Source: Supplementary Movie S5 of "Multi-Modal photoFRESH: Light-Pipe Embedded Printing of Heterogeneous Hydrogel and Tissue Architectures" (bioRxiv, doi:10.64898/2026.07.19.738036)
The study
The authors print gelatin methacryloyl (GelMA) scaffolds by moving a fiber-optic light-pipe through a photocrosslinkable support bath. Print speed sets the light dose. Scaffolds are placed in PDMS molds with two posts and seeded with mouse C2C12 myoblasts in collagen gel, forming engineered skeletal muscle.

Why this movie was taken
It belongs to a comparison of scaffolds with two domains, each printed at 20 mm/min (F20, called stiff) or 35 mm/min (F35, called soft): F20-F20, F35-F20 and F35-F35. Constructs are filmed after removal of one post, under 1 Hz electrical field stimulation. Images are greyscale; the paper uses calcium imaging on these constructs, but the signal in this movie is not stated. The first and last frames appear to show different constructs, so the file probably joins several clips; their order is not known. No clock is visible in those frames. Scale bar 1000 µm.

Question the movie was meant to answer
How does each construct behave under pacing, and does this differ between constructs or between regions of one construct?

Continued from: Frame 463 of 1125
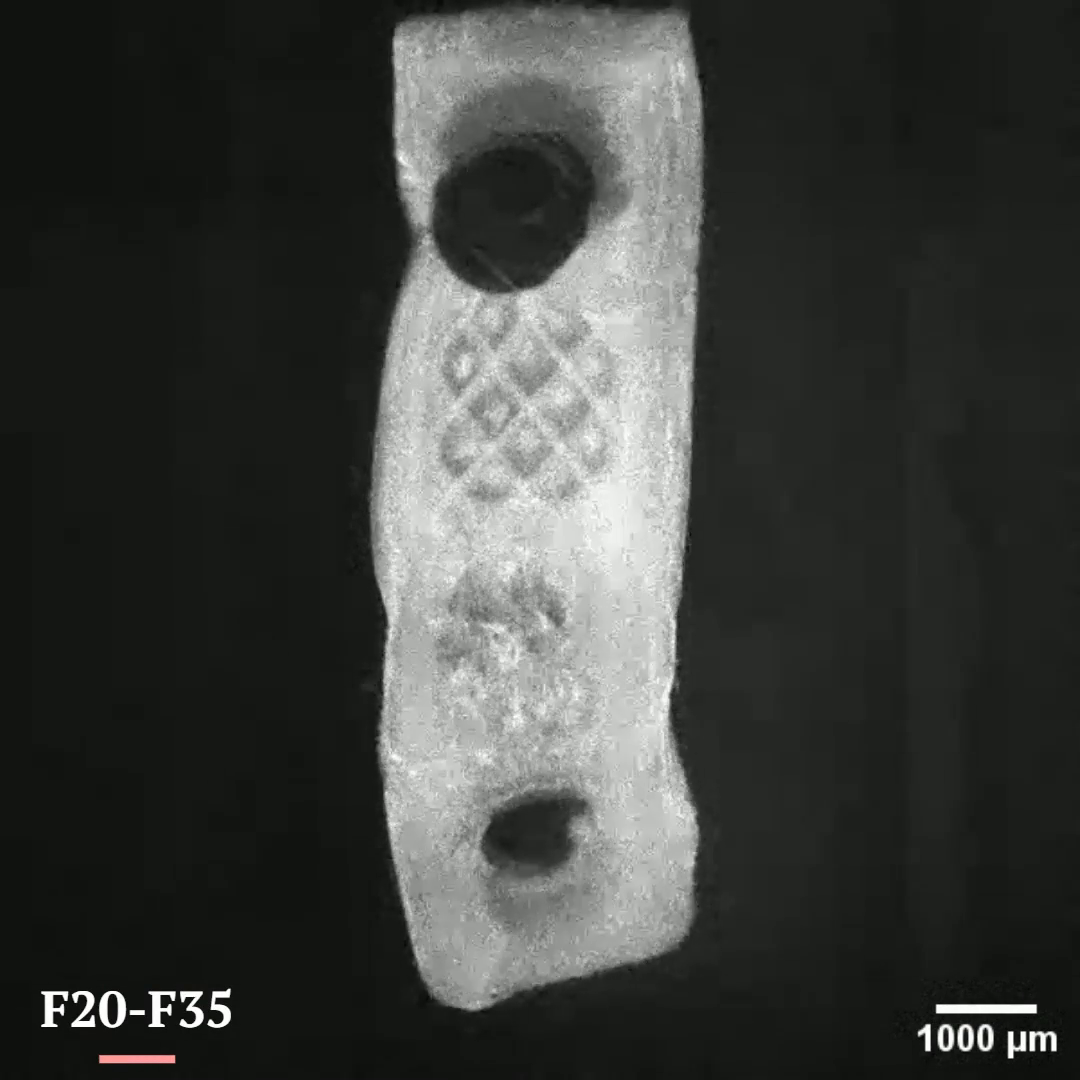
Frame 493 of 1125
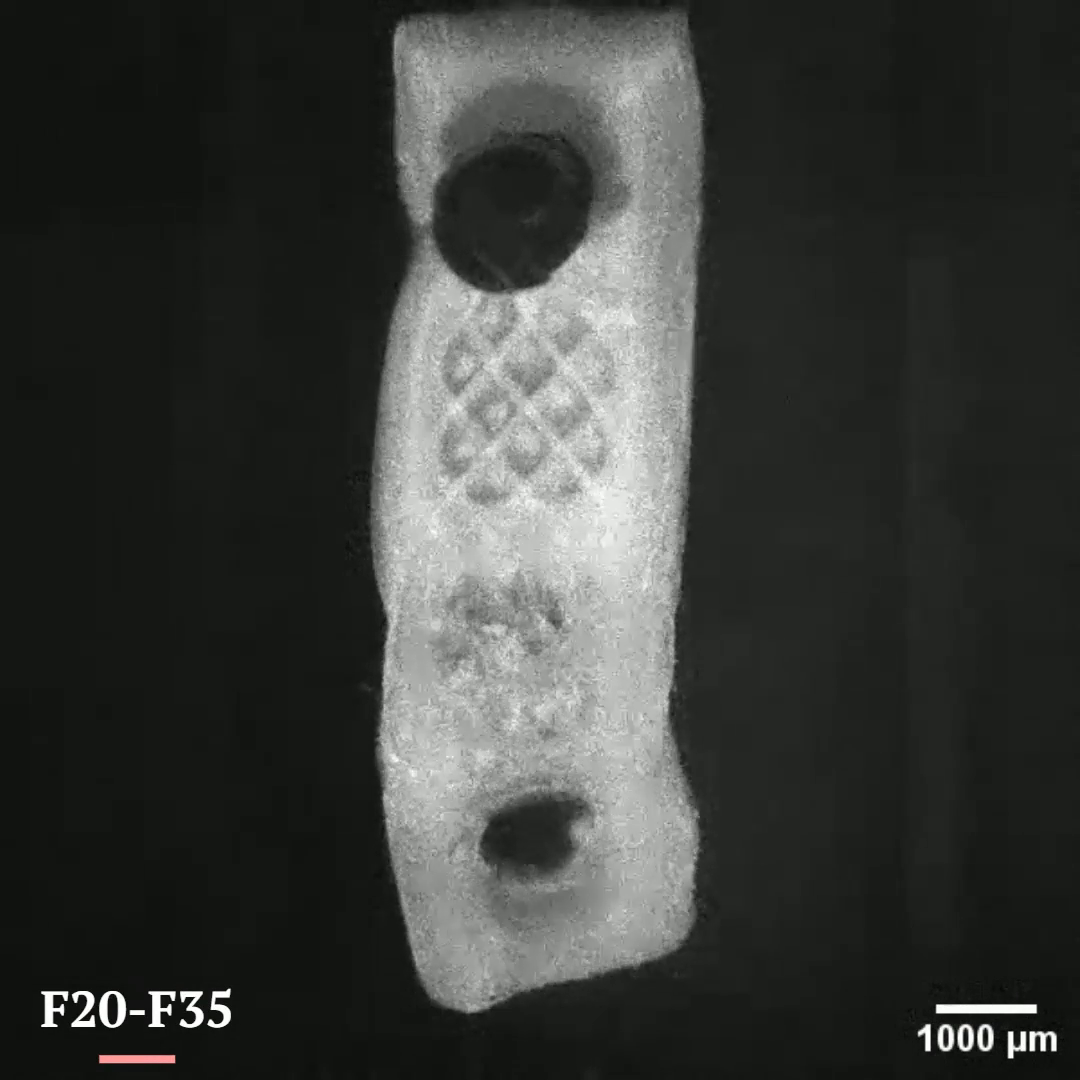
The F20-F35 muscle finishes the twitch that began at 463, then rests through 493. At 465 the vacated hole is pulled about 60 µm toward the post and the tip about 55 µm, so this flash does produce clear shortening. The streaks and signal fade by about 469, and the free end is nearly at rest by then too. Fast rise and slower fall recur, fitting release from the sarcoplasmic reticulum and SERCA uptake.

The next beat, due about 31 frames after 463, has not begun at 493. The interval between responses is close to 31–32 frames here, so 493 is still just before the pulse rather than a missed or late beat.

The pull is graded along the strip: about 16 µm at the crisp lattice, 23 µm between lattices and 39 µm at the patchy one. The patchy lattice shortens by about 1.3% against 0.4% in the crisp lattice, so the two domains can be told apart mechanically.

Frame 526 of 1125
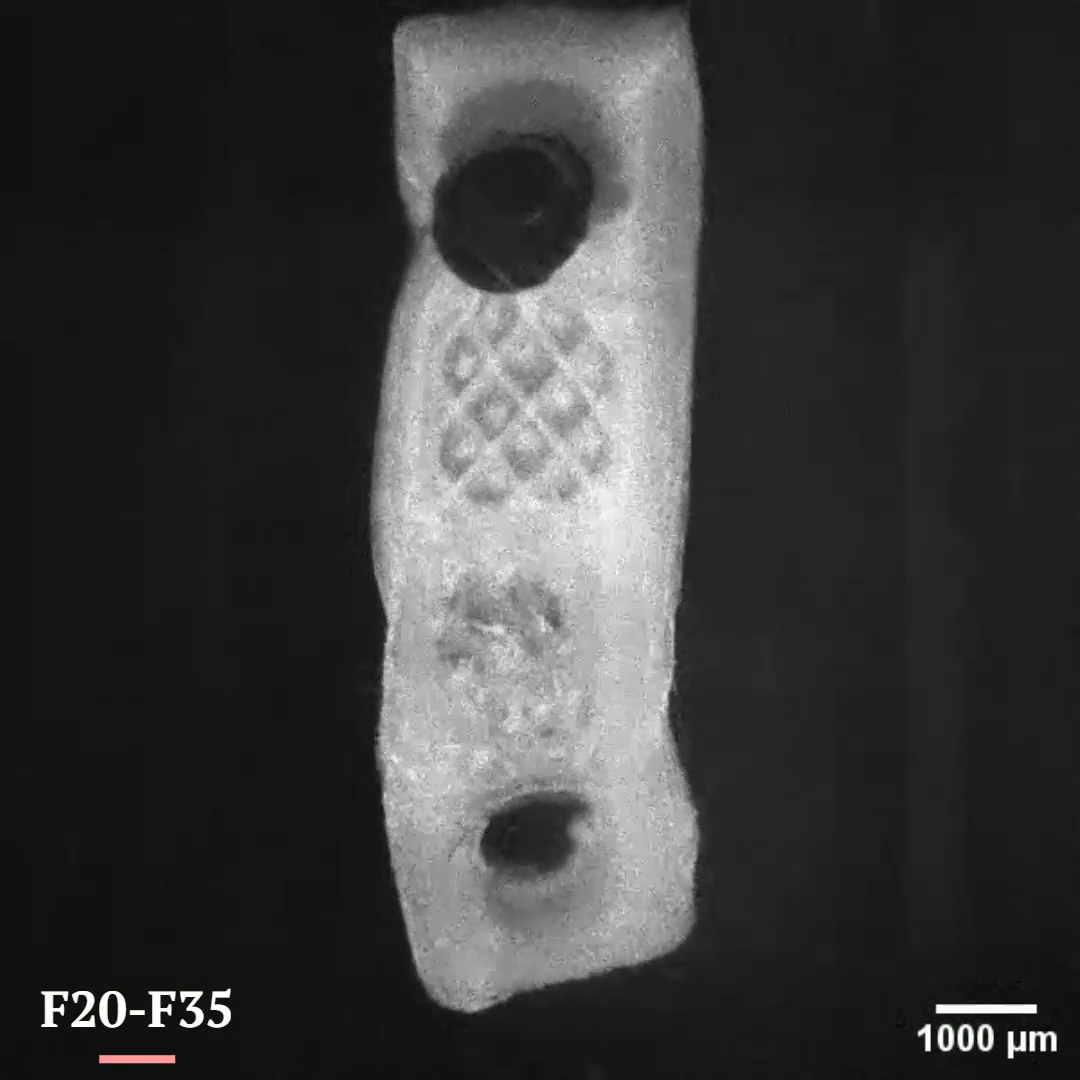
The F20-F35 muscle fires on time at 495, not late: the signal has jumped about 8% there, and by 499 it is already fading. The fine streaks beside the free-end hole at 499 are the tail of that transient, which explains why they seemed weak. The vacated hole is pulled about 54 µm toward the post at 497 and has recovered by about 503, so calcium-like signal and shortening rise and fall together, with shortening about two frames behind.

The muscle then rests until about 525, when the signal starts to climb again. Frame 526 lies at the very onset of the next beat, before the free end has moved, so its quiet look is the end of the rest phase. Beats near 401, 433, 463 and 495 are 30–32 frames apart, with no dropped response.

Pulling on the patchy lattice (about 37 µm) again exceeds that on the crisp lattice beside the post (about 11 µm). The steady size of successive twitches argues against fatigue so far.

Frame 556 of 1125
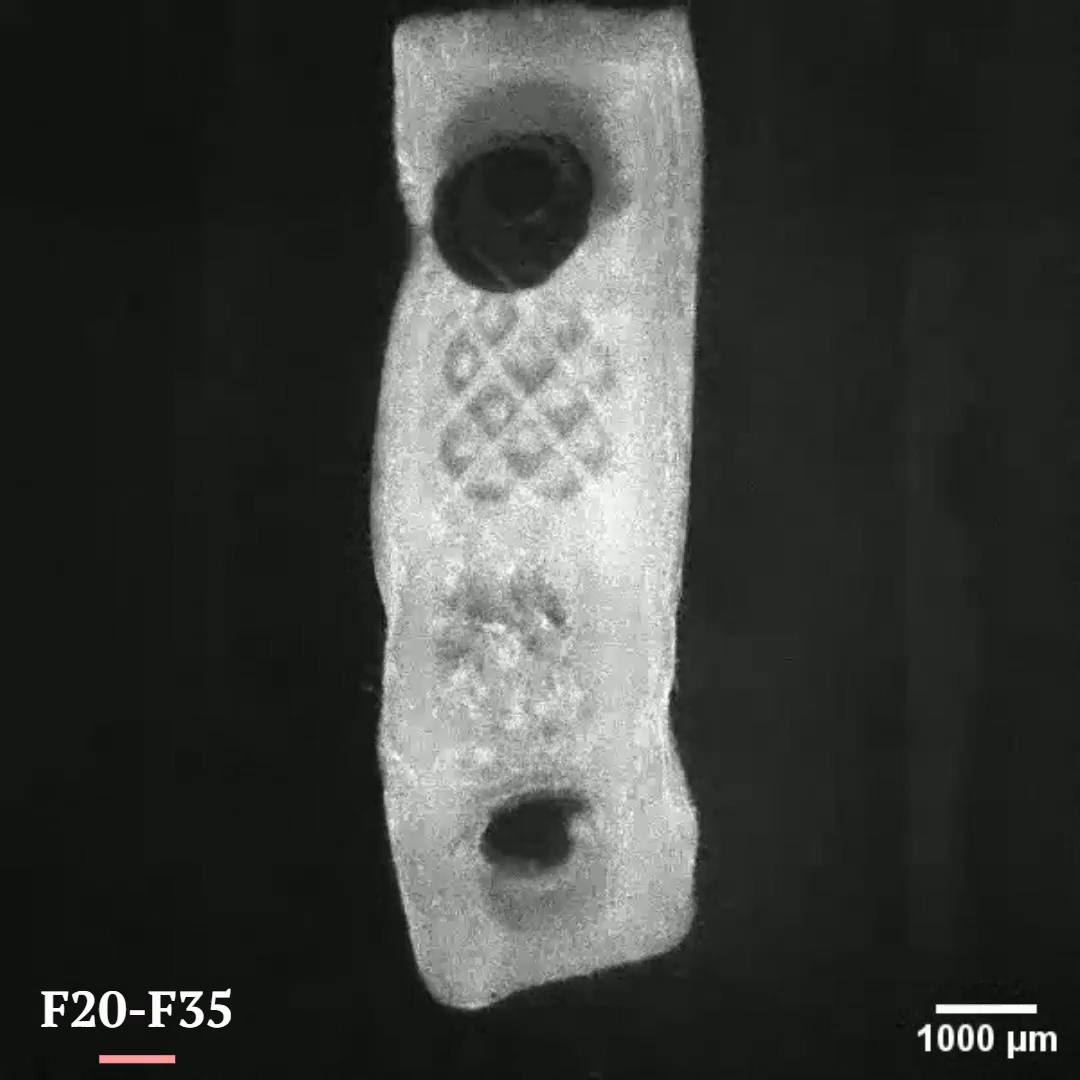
The F20-F35 muscle answers both pulses in this interval. It twitches at 527, pulling the vacated hole about 60 µm toward the post, relaxes by about 533, and rests through 555. No beat is skipped: the 527 response falls between sparsely sampled views. At about 556 the next signal rise begins, and by 557 lengthwise streaks stand out along the margins, with the hole already some 25 µm closer to the post; full pull, about 60 µm, follows at 559.

The spacing of 30–32 frames is unchanged and the amplitude matches that of earlier beats. Excitation of the myotubes is therefore regular, with no sign of marginal capture. A codec refresh would not produce a reversible shift of the free end against a still post.

The crisp lattice moves 11–15 µm and the patchy one 38–40 µm at peak. Shortening measures about 0.3–0.5% in the crisp lattice and 1.0–1.4% in the patchy one, again more in the presumed soft domain.

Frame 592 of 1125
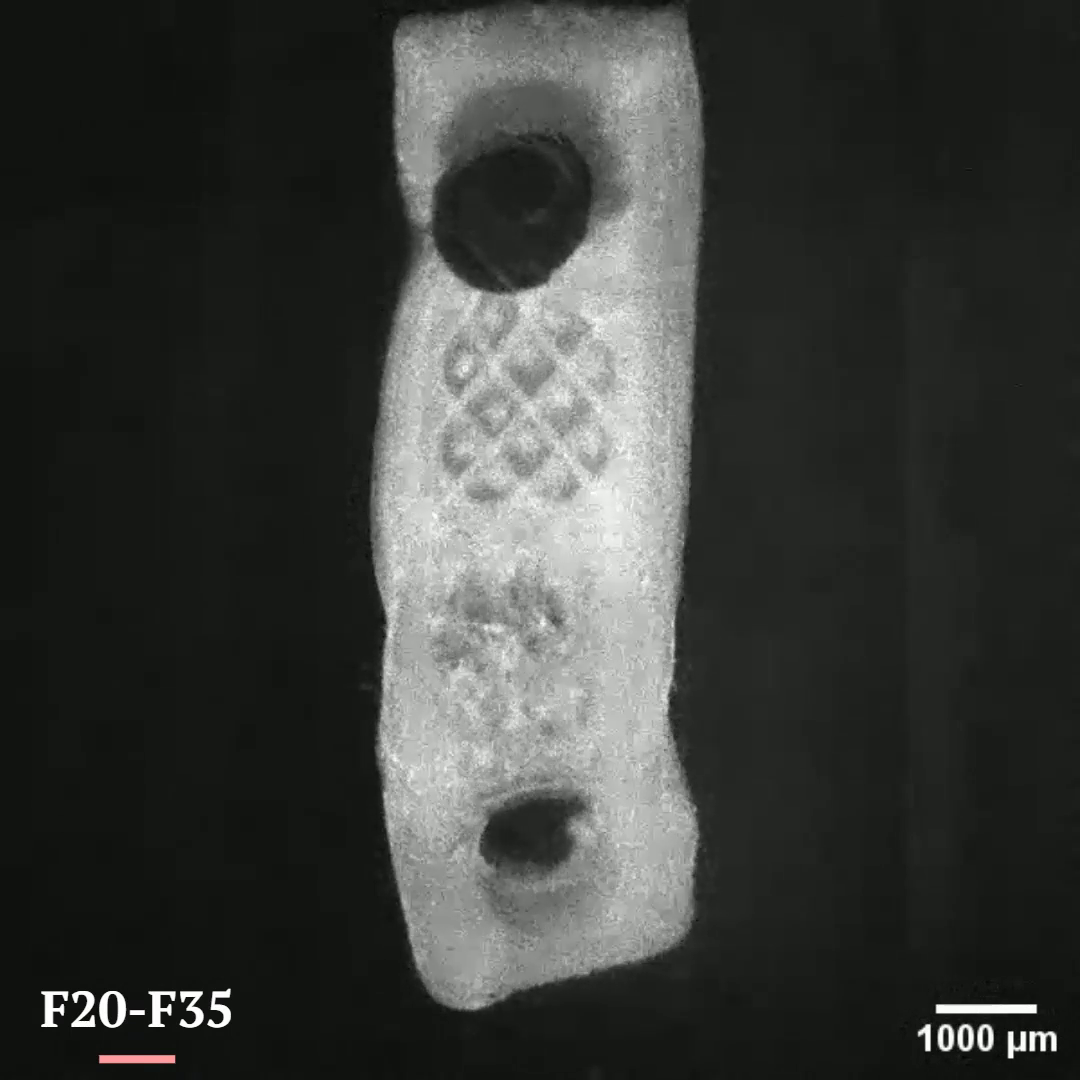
The F20-F35 muscle relaxes after the beat at 556–559 and then twitches again on schedule at 589. The first transient has faded by about 563, as calcium returns to the sarcoplasmic reticulum, and the tissue rests until 587. At 589 the signal jumps nearly 8%, and by 591 the vacated hole is pulled about 60 µm toward the post. Frame 592 therefore shows the muscle near peak shortening while its signal is already about halfway down, which is why the streaks look faint there.

This separation is informative: the mechanical response outlasts the calcium-like signal by a few frames, as expected when force follows calcium binding and cross-bridge cycling decays slowly. The beat is answered one-to-one, so alternate-beat capture is not supported.

The patchy lattice moves about 35 µm and shortens about 0.8%; the crisp lattice moves 13 µm and shortens about 0.2%. The presumed soft domain again yields more.

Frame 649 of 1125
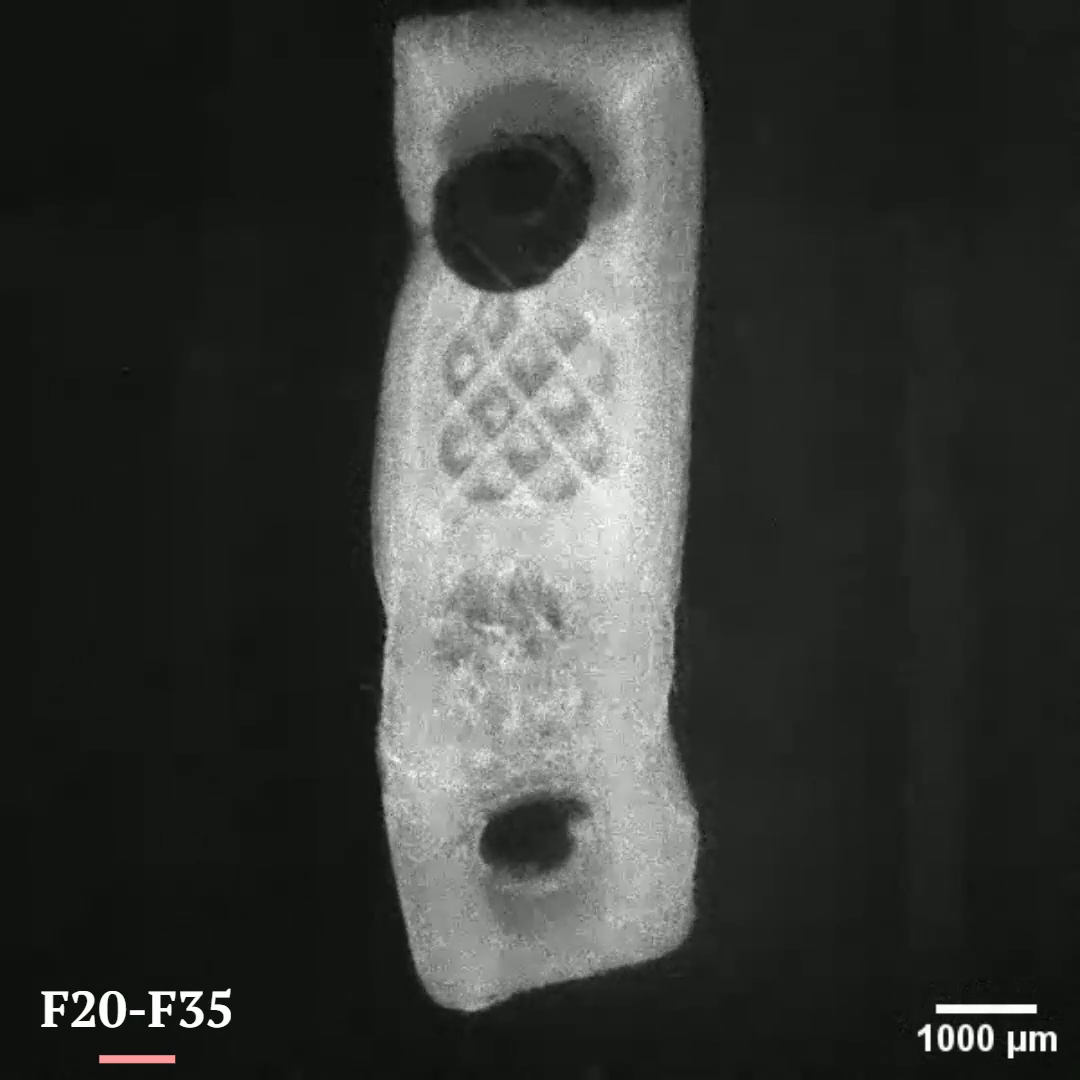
The F20-F35 muscle releases calcium again at 621, one pulse after its response at 589. The signal starts up at 619, peaks at 621 with lengthwise streaks along both margins beside the post, and is nearly back by 627. The spacing from 589 is 32 frames, so the muscle still answers each pulse rather than every second one.

This flash comes with clear shortening: at 621 the vacated hole is about 58 µm and the tip about 53 µm closer to the post, then both return within about six frames. The size is the same as at earlier beats, so pacing has not tired the muscle. The muscle rests through 649, and the next beat is due around 651–653.

The patchy lattice shifts about 34 µm and shortens about 1.1%. The crisp lattice shifts about 10 µm; its shortening is smaller but harder to measure in a single beat. The brightest streaks run along the margins rather than in the lattices, suggesting that most of the responding myotubes are aligned along the edges.

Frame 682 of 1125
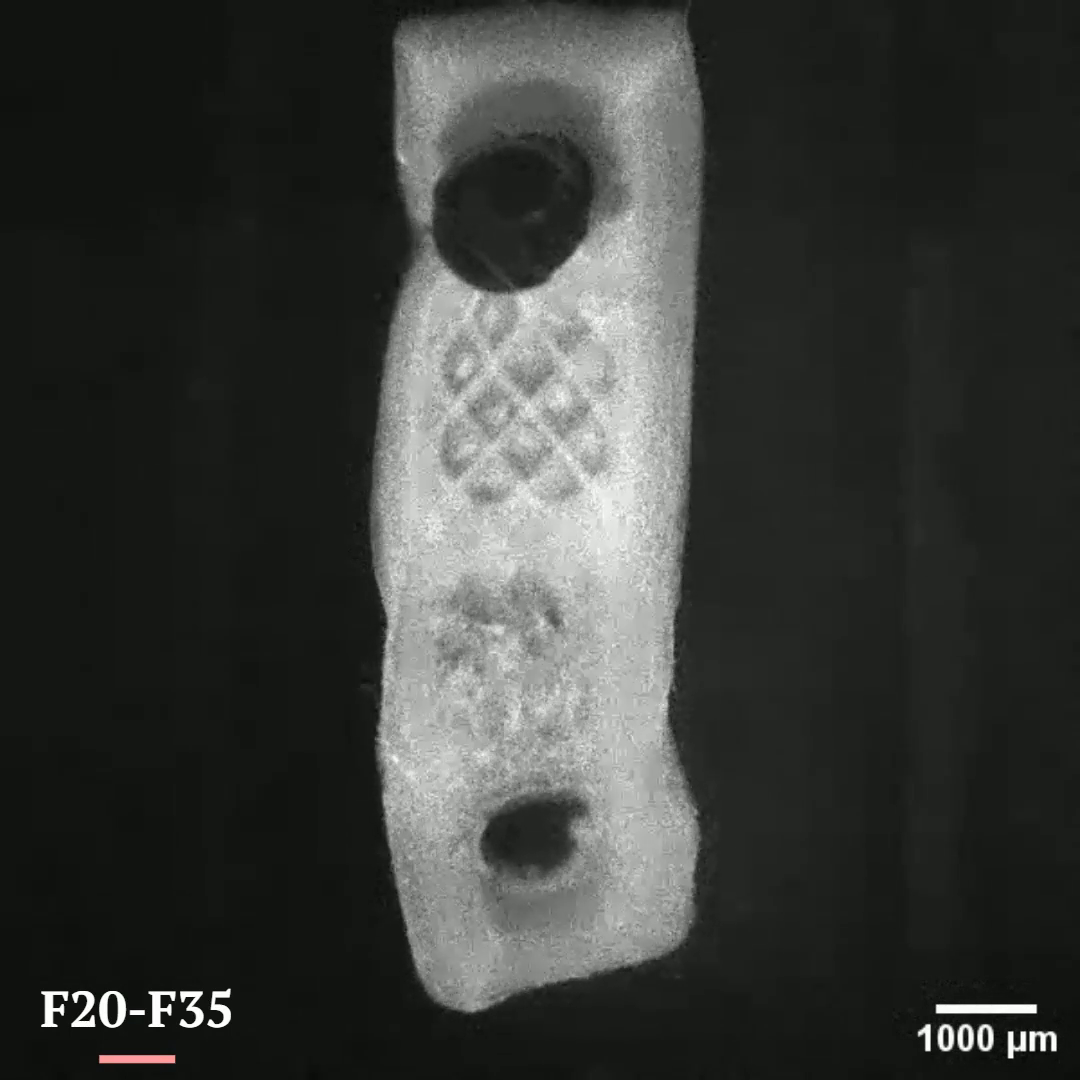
The F20-F35 muscle answers the pulse at 651–653, then rests until 682. The signal rises at 651 and stays high through 653, then falls through 655, so the crisp flank seen there is the decay of a genuine response. The vacated hole moves about 57 µm toward the post by 653 and the tip about 49 µm, matching earlier twitches. The recorded signal peak is slightly lower than at other beats, probably because the sampled frames straddle it, since the pull is undiminished.

The beat is neither missed nor weak, so the myotubes reach threshold and recover calcium in time for each pulse. The muscle is at rest at 681–682, at the very end of the interval before the next response.

The patchy lattice moves about 38 µm and shortens about 1.1%, compared with 12 µm and about 0.3% for the crisp one beside the post. The contrast is therefore stable over beats. The region near the post may be somewhat restrained by the anchor, but F20-F20 shows no such difference between its lattices.

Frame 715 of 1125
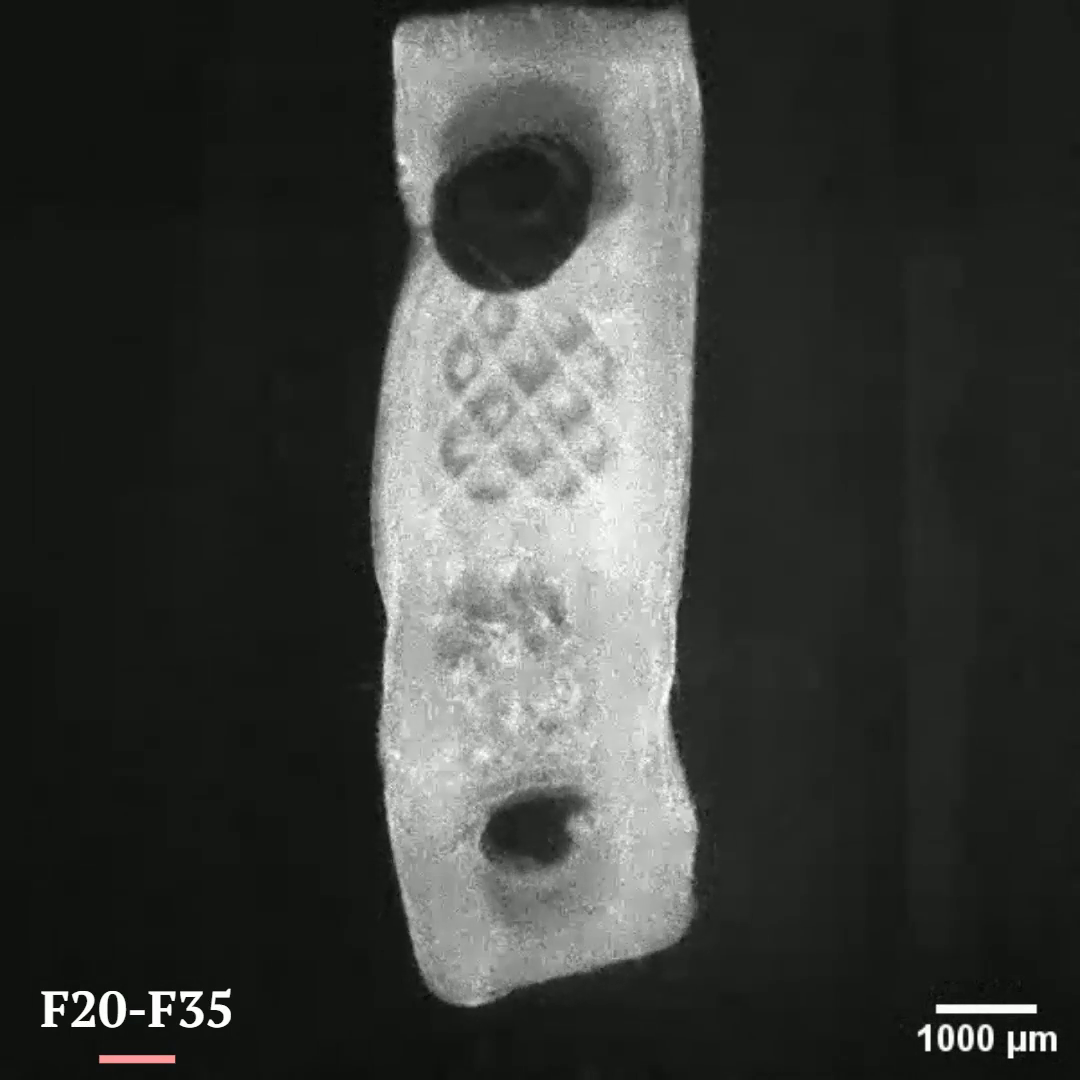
The F20-F35 muscle answers two successive pulses here, at 683–685 and 715. The first begins at 683, one frame after the previous view, and has nearly gone by 689: its signal rises about 8% and the vacated hole is pulled about 55 µm toward the post. The tissue then rests through about 711. By 713 the signal is rising again, and at 715 lengthwise streaks mark both margins beside the post while the hole sits about 54 µm and the tip about 49 µm closer to the post.

The two beats are 32 frames apart, so capture remains one-to-one and nothing suggests falling excitability or slow calcium recovery. Twitch size has changed little since the clip began.

Marks around the crisp lattice move 8–10 µm and those around the patchy lattice 34–37 µm. The crisp lattice shortens about 0.3% and the patchy one about 1%, so the domain near the free end yields about three times as much in both beats.

